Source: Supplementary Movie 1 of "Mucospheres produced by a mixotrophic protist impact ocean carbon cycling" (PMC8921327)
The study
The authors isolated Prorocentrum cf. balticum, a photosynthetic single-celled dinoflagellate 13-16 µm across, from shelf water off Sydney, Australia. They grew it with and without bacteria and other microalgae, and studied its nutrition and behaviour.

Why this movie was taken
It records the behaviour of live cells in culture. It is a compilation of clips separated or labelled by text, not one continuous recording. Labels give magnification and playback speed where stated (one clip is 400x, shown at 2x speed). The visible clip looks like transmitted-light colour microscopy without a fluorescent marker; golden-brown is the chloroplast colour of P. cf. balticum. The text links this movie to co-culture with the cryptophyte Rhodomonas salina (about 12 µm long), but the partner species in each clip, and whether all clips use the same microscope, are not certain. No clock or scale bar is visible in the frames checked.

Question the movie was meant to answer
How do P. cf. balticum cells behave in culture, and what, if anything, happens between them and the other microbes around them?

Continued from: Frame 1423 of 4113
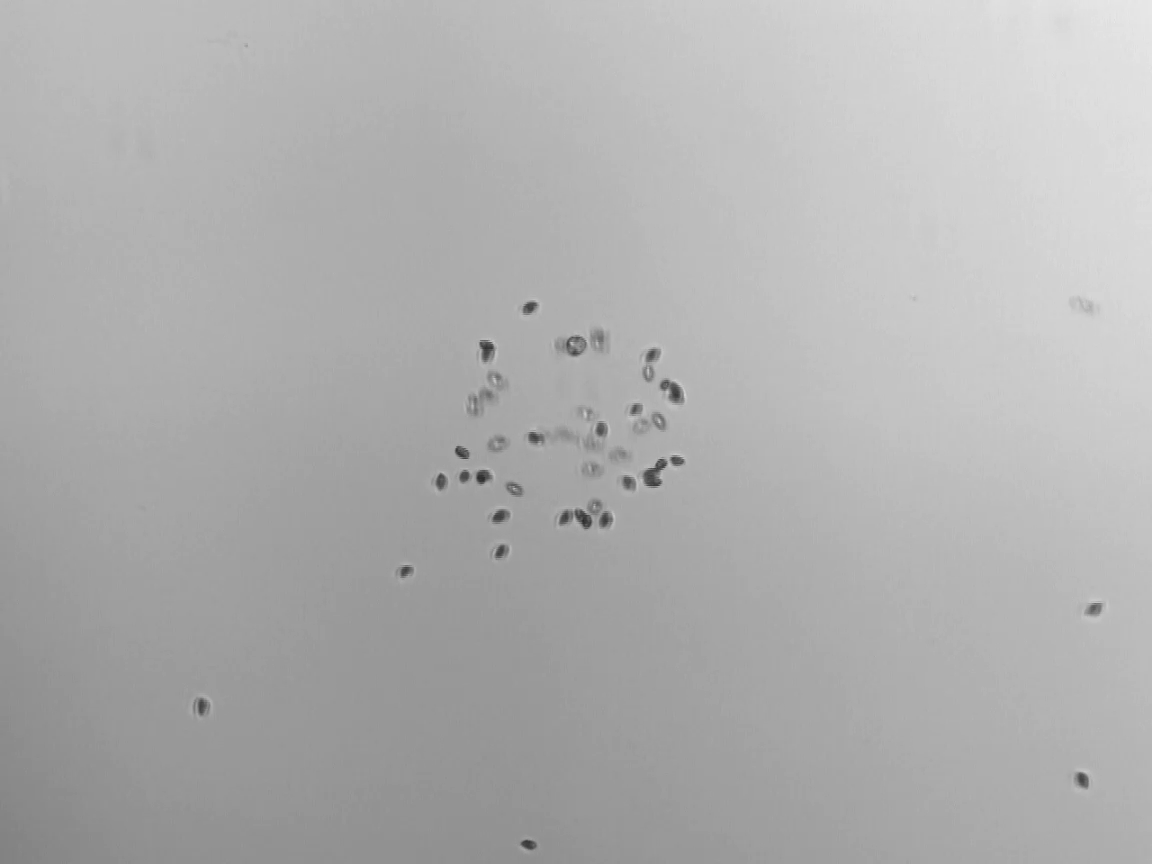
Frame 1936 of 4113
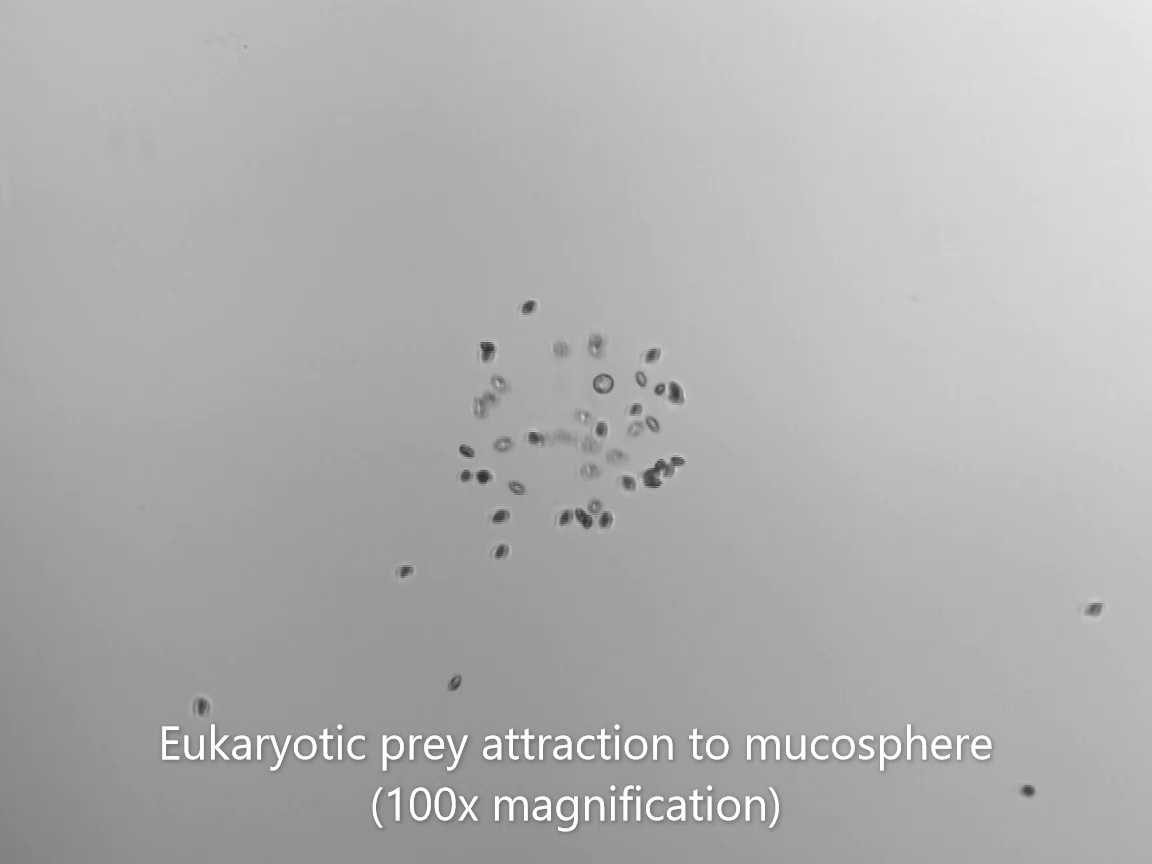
The mucosphere catches a free-swimming alga, probably *Rhodomonas*. The swimmer turns and travels about 300 µm on a nearly straight course to the cluster's edge, then stops advancing on reaching the held cells. For a while it jerks and turns within about 10 µm, then becomes still and remains there. Contact followed by struggling and immobility is what sticky gel should produce; cryptophytes meeting a related species' trap also twitch before they stick (PMC10384473).

The caption says "attraction", but the tracks are mixed: one alga beside the cluster swims off at the start, and another comes within about 45 µm before turning away. A chance hit followed by sticking remains possible.

The larger round cell, now more securely *P. cf. balticum*, loops over about 10 µm at one spot near the edge for most of the interval, then darts among the prey. None is visibly eaten. As the darting starts, the suspended algae on both sides shift up to 6 µm inward while those in the lowest, sharp layer stay put. The gel above its base therefore yields, perhaps because tension or flow maintained by the turning cell has changed.

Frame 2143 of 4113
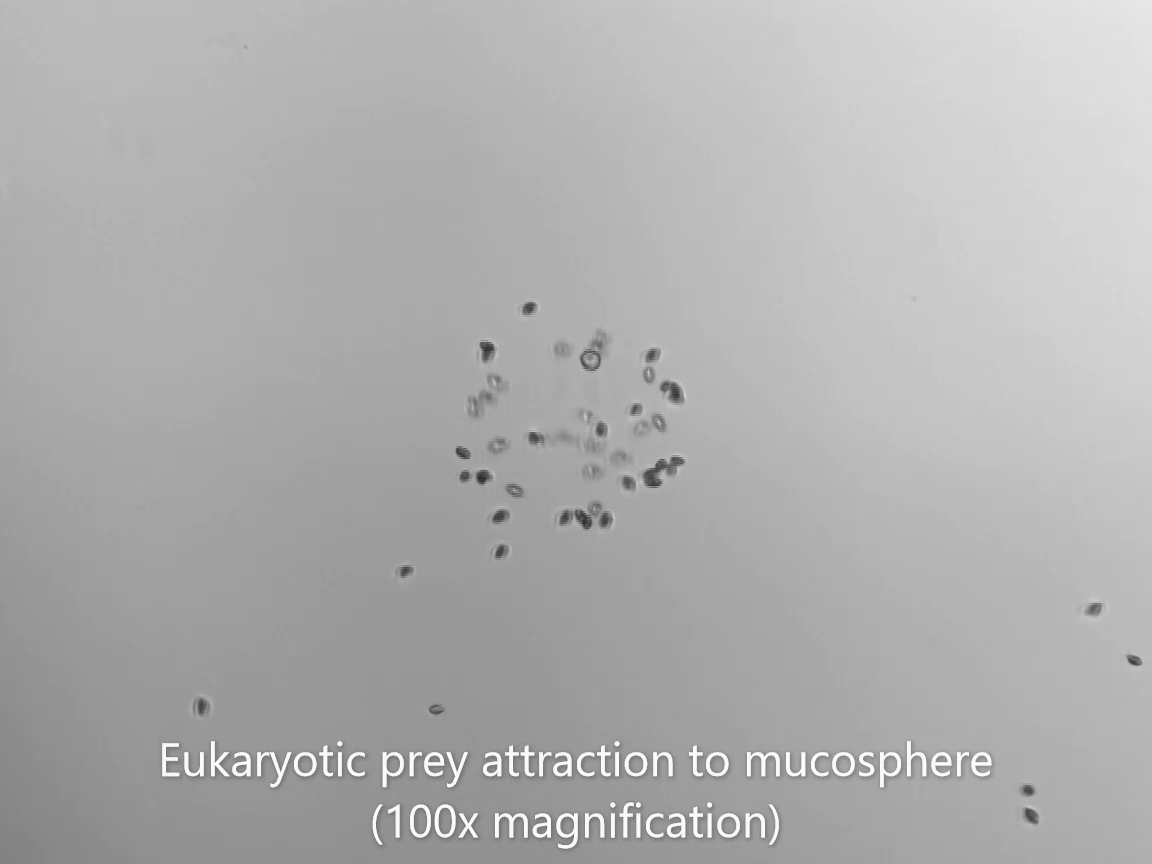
The mucosphere relaxes outward as *P. cf. balticum* stops darting. The dinoflagellate continues its runs among the prey, ranging over some 50 µm, then settles beside blurred prey near the place it occupied before the darts and hardly moves again. As it settles, suspended algae on opposite sides return to within about 1 µm of their earlier positions, while those in the lowest layer never shifted. That timing favours a soft, elastic gel flexed by the swimmer's activity over lasting contraction or a simple focus change.

The alga caught earlier stays motionless among its neighbours, so its arrest lasts. No further prey is gained. One free swimmer, probably *Rhodomonas*, traces a steady arc of roughly 500 µm that comes within about 45 µm of the nearest held cells and then curves away without slowing. A second swims across below without turning in. If the gel releases an attractant, these two show no clear response, but two tracks cannot exclude weak or short-range attraction.

The prey beside the parked dinoflagellate remain visible, so no ingestion is evident.

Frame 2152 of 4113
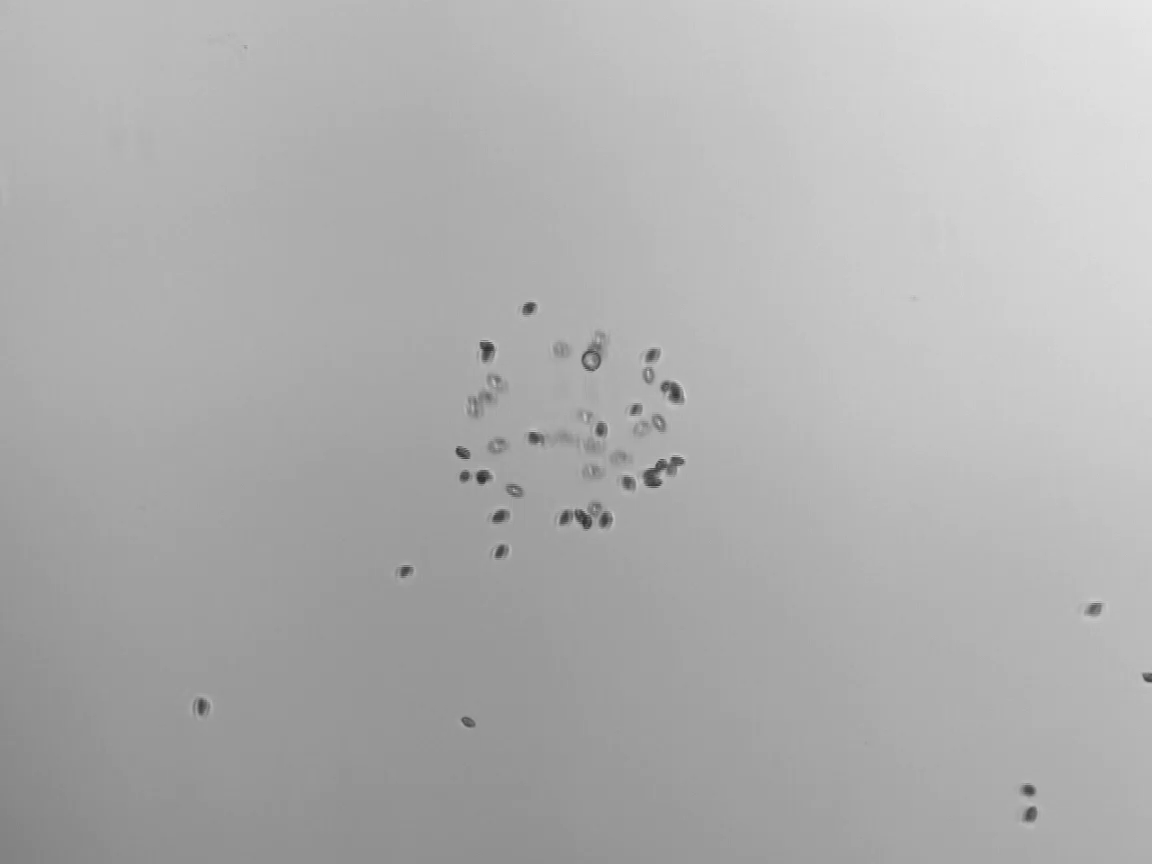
The mucosphere neither gains nor loses visible prey in these last frames of the clip, and free-swimming algae nearby, probably *Rhodomonas*, show no turn toward it. One swimmer below the cluster advances about two body lengths (roughly 20-25 µm), simply continuing the steady course it was already on, which runs past the cluster and brings it no closer to the nearest held cells. Another, several hundred micrometres away, moves slightly farther off. These brief tracks add little, but they fit swimming that is not steered by the gel at these distances.

The held algae, including the one caught earlier, keep their places at their various depths, as gel retention predicts. *P. cf. balticum* remains beside its blurred prey, with no ingestion visible. The "attraction" caption has now gone. The clip as a whole shows one clear capture on contact and lasting retention, while directed attraction stays open: one swimmer ran into the trap, but others passed or turned away.

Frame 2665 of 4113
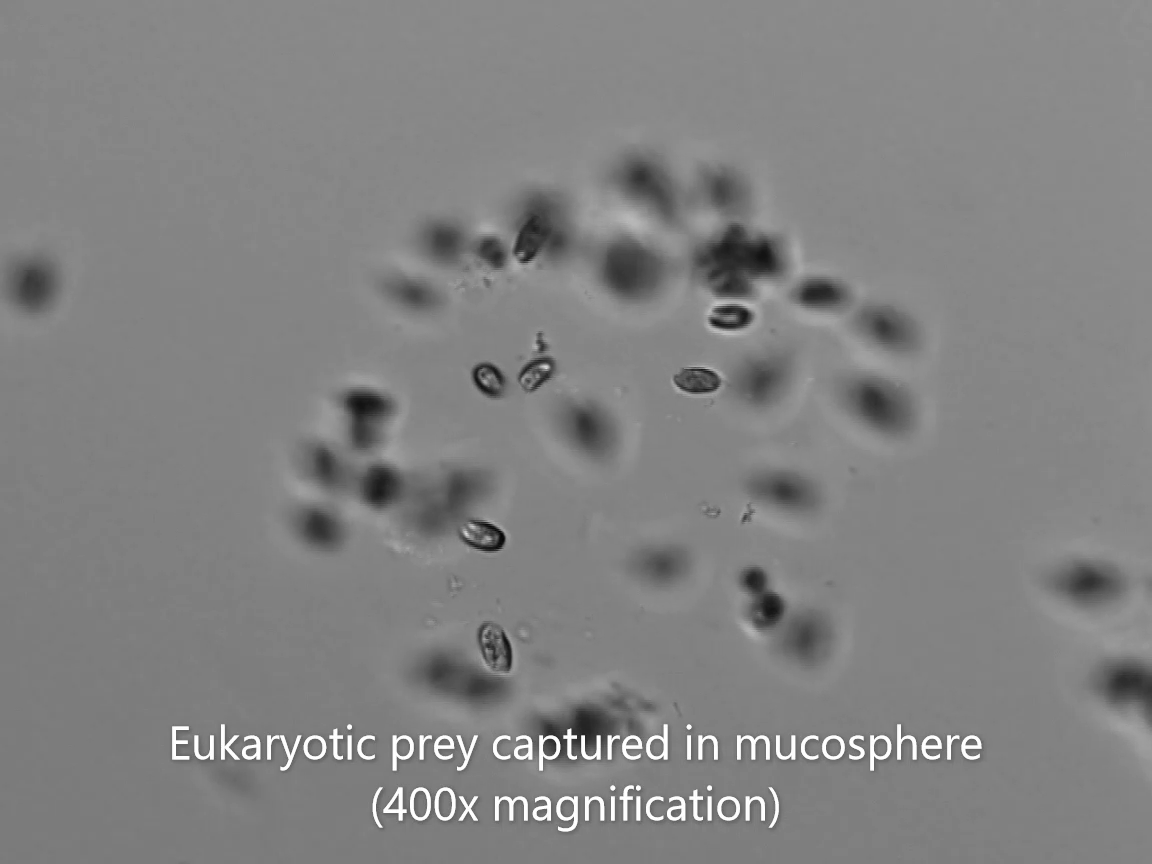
The mucosphere in this 400x clip takes in another prey. A swimming alga, at first only a blur outside and at another depth, reaches the rim, turns end over end against the held cells there, then works inward by 35-40 µm and comes to rest beside an alga near the middle. There it turns for a while and settles. Its motion changes from open swimming to tumbling in place once it meets the cluster, as sticky gel would cause.

The cluster forms a dome or sphere at least two layers deep: as the focus rises, the outer algae blur and about six nearer the middle sharpen. If these algae are 12 µm *Rhodomonas*, it spans about 160 µm. Algae outside blur along with the rim, so they lie at a similar height, perhaps on the chamber floor.

The other held algae keep their places and show little or no turning. Bacteria-sized specks sharpen at the inner algae's level, so the same gel probably traps both kinds of prey.

The larger, rounder, granular cell near the rim, probably *P. cf. balticum*, stays put. It takes no visible part in the capture, and no ingestion is seen.

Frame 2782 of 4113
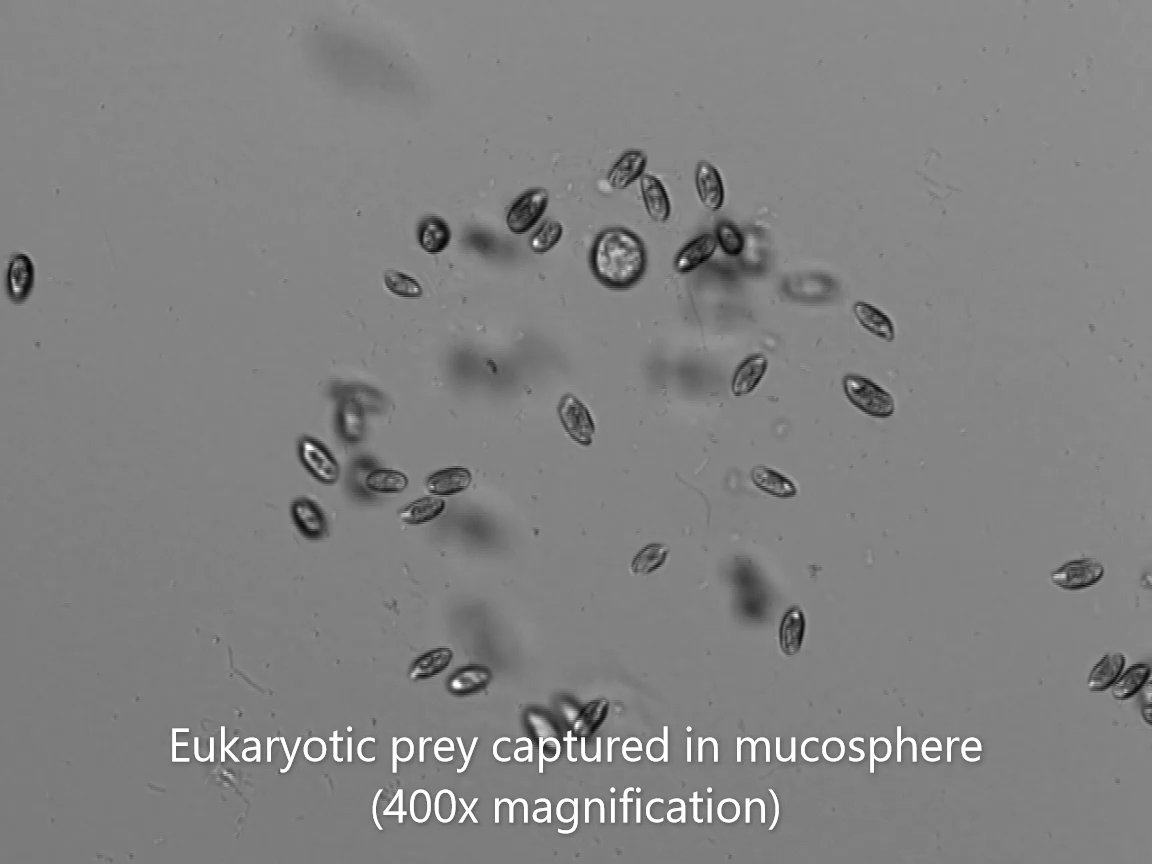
The mucosphere appears to hold prey in a dome resting on the chamber floor. Focus first picks out the inner algae, then others farther out, and finally a broad layer level with the outlying algae and with bacteria-sized specks and filaments spread across the field. Only the algae and specks above that layer clearly need gel to hold them up. Those at floor level could have settled, although their crowding inside the outline and scarcity outside still favour retention by the mucosphere's base.

The prey now show a tapered body, several with a notch at one end, which fits the cryptophyte Rhodomonas. The round, granular cell spans about 14-15 µm on their scale, strengthening its identification as P. cf. balticum. Its granules could be starch, lipid or digested food; they don't establish feeding.

Both predator and prey hold still, and prey that blur keep their positions, so no ingestion is visible. A faint smear outside the dome late on is probably a swimmer at another depth.

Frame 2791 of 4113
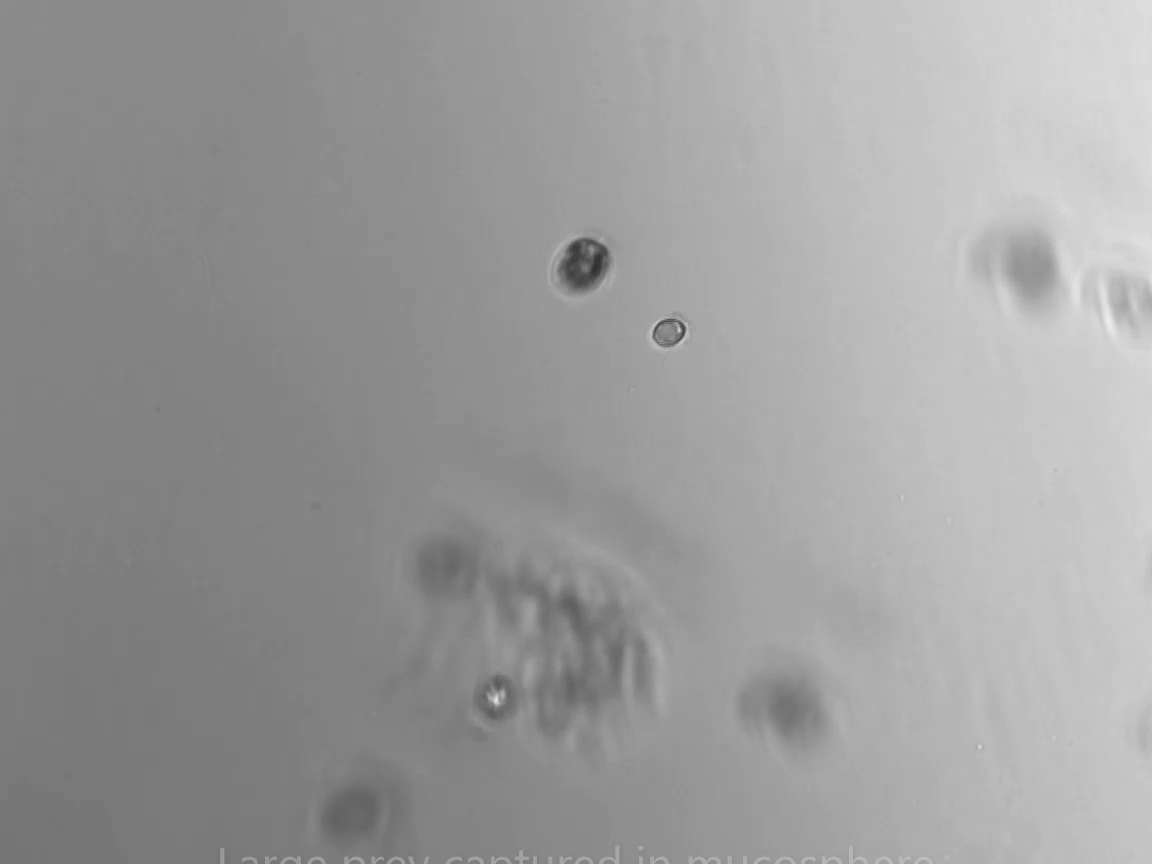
The last *Rhodomonas*-like prey stay held while a cell outside the dome keeps swimming: the faint smear moves about one and a half body lengths (15-20 µm) toward the dome before the clip ends, supporting a swimmer at another depth. That step is too short to show attraction, and no contact follows.

A new clip brings in what may be larger prey. Two cells lie close together in focus: a dark, densely pigmented one and a paler, oval one about two-thirds as long. If this clip shares the scale of the earlier 200x clip, they are roughly 16-20 µm and 11 µm, so the paler cell is the better size match for *P. cf. balticum* and the dark one could be the large prey; identity is uncertain. The blurred, coarsely textured body nearby is larger still, though defocus inflates it, and could be a large protist or a packed aggregate. Blurred cells at other depths could be suspended by gel, but free swimmers would look the same here.

The caption now fading in says "large prey captured", yet no mucosphere boundary is clear, and neither arrest nor ingestion is visible. Whether any large body struggles while staying in place would be the useful test.

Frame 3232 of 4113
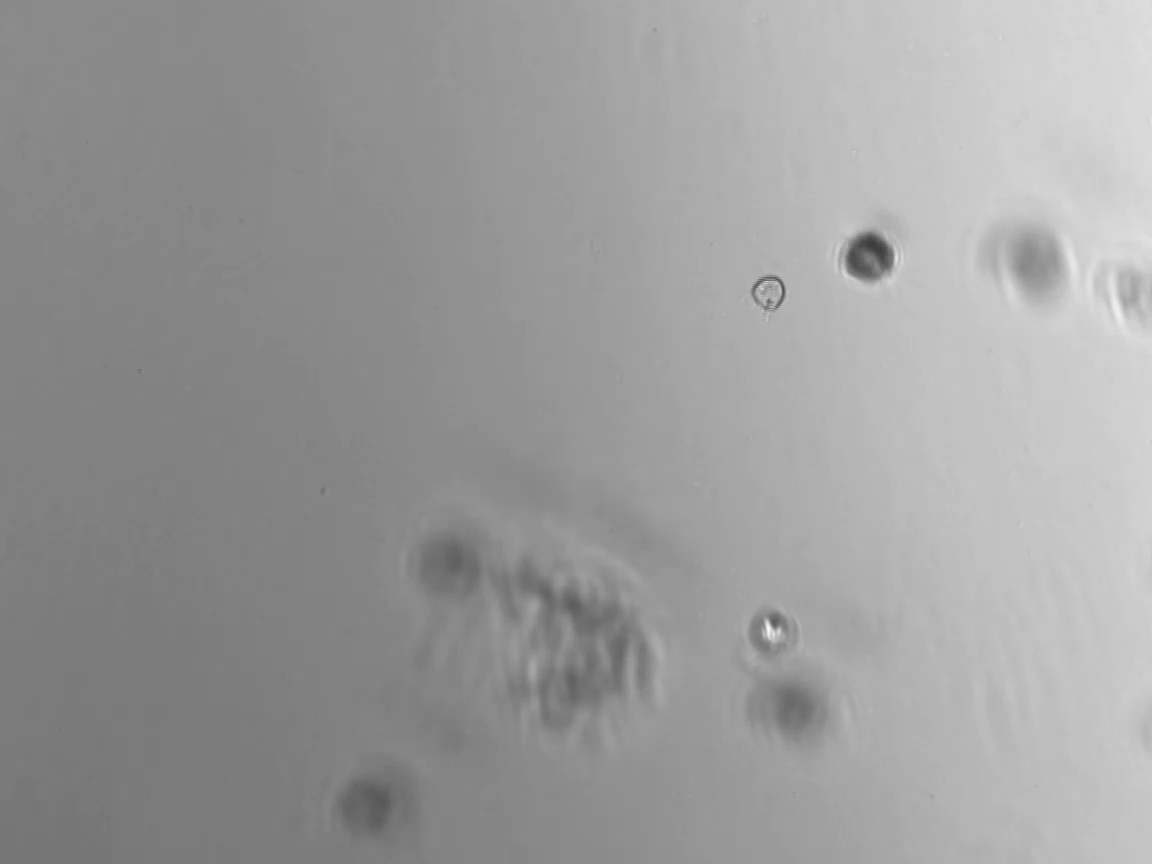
The likely captive is the dark, motile cell, which behaves as though tethered to its smaller, paler companion. It swings from one side of that companion to the other and dips out of focus, yet stays roughly 20-50 µm away, while the two together shift well over 30 µm. The paler cell tends to move in the same direction as the dark one at once or slightly later, as if pulled through shared gel or a thread.

The paler cell turns from an oval to a nearly circular outline, as a flattened *Prorocentrum* would, which supports it as *P. cf. balticum*. The dark cell is about one and a half times as wide and also changes between oval and round as it rolls. At 11-14 µm for the paler cell, it would be roughly 16-24 µm, a large prey.

A bright, refractile cell glides evenly past the blurred textured body without slowing, so slow flow may explain part of the pair's shared drift. That body neither moves nor struggles and could be debris. No gel edge, initial capture or ingestion is visible.

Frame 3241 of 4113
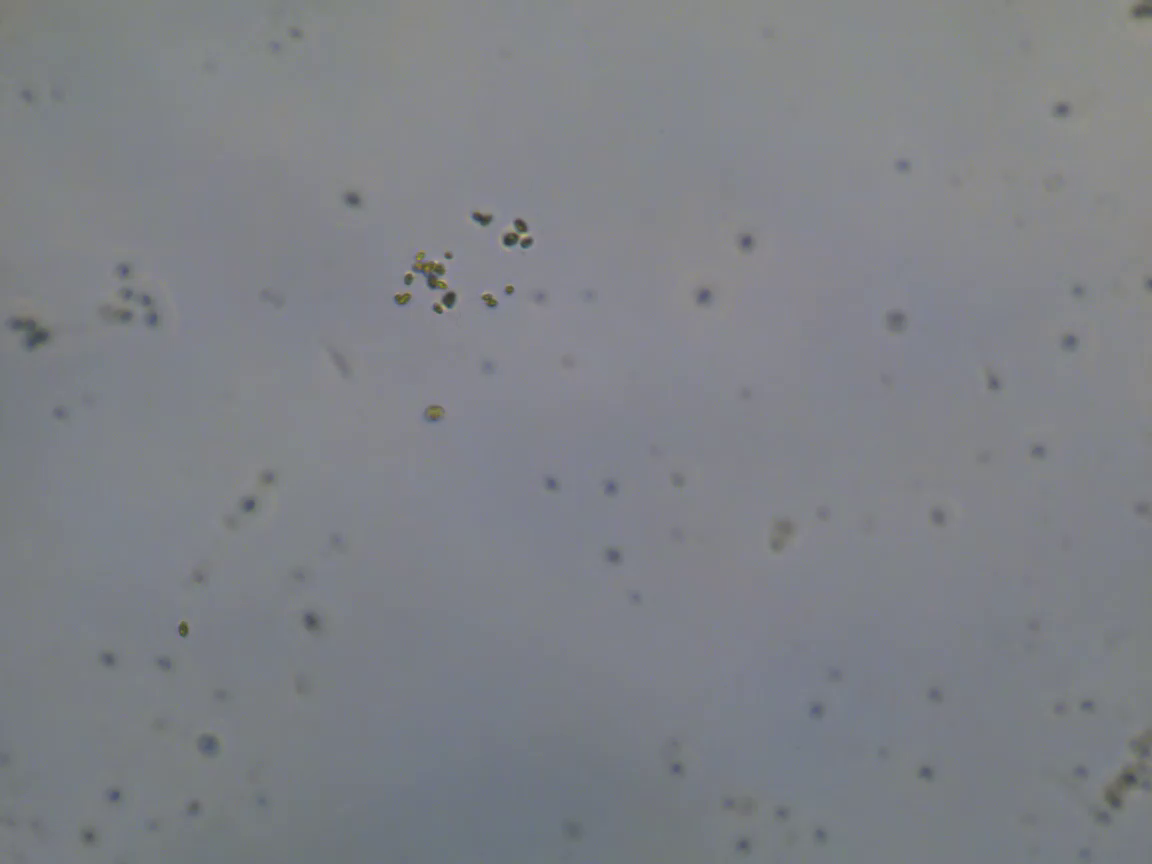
Several algal clumps now hang at different depths in a new, wider clip, which fits mucospheres or their remnants holding prey together, though no gel edge shows. About 20 pigmented cells form the sharpest group. If they are about 12 µm long, like *Rhodomonas*, the group spans roughly 120 µm, within the range of the earlier mucospheres. Here, though, cells touch in packets of two or more with gaps between, rather than studding a shell. The gel could be collapsed or broken, or the algae could simply have aggregated; cells that stayed together after dividing would also look like this.

Many other cells are single and blurred, so either swimming or suspension could explain their depth. A slightly larger lone cell near the main group could be *P. cf. balticum*, but that is a guess. The cells I can follow hold position over these few frames, too briefly to show sinking or trapping.

The previous clip ended without showing ingestion, so its "large prey captured" caption remains supported only by possible tethering.

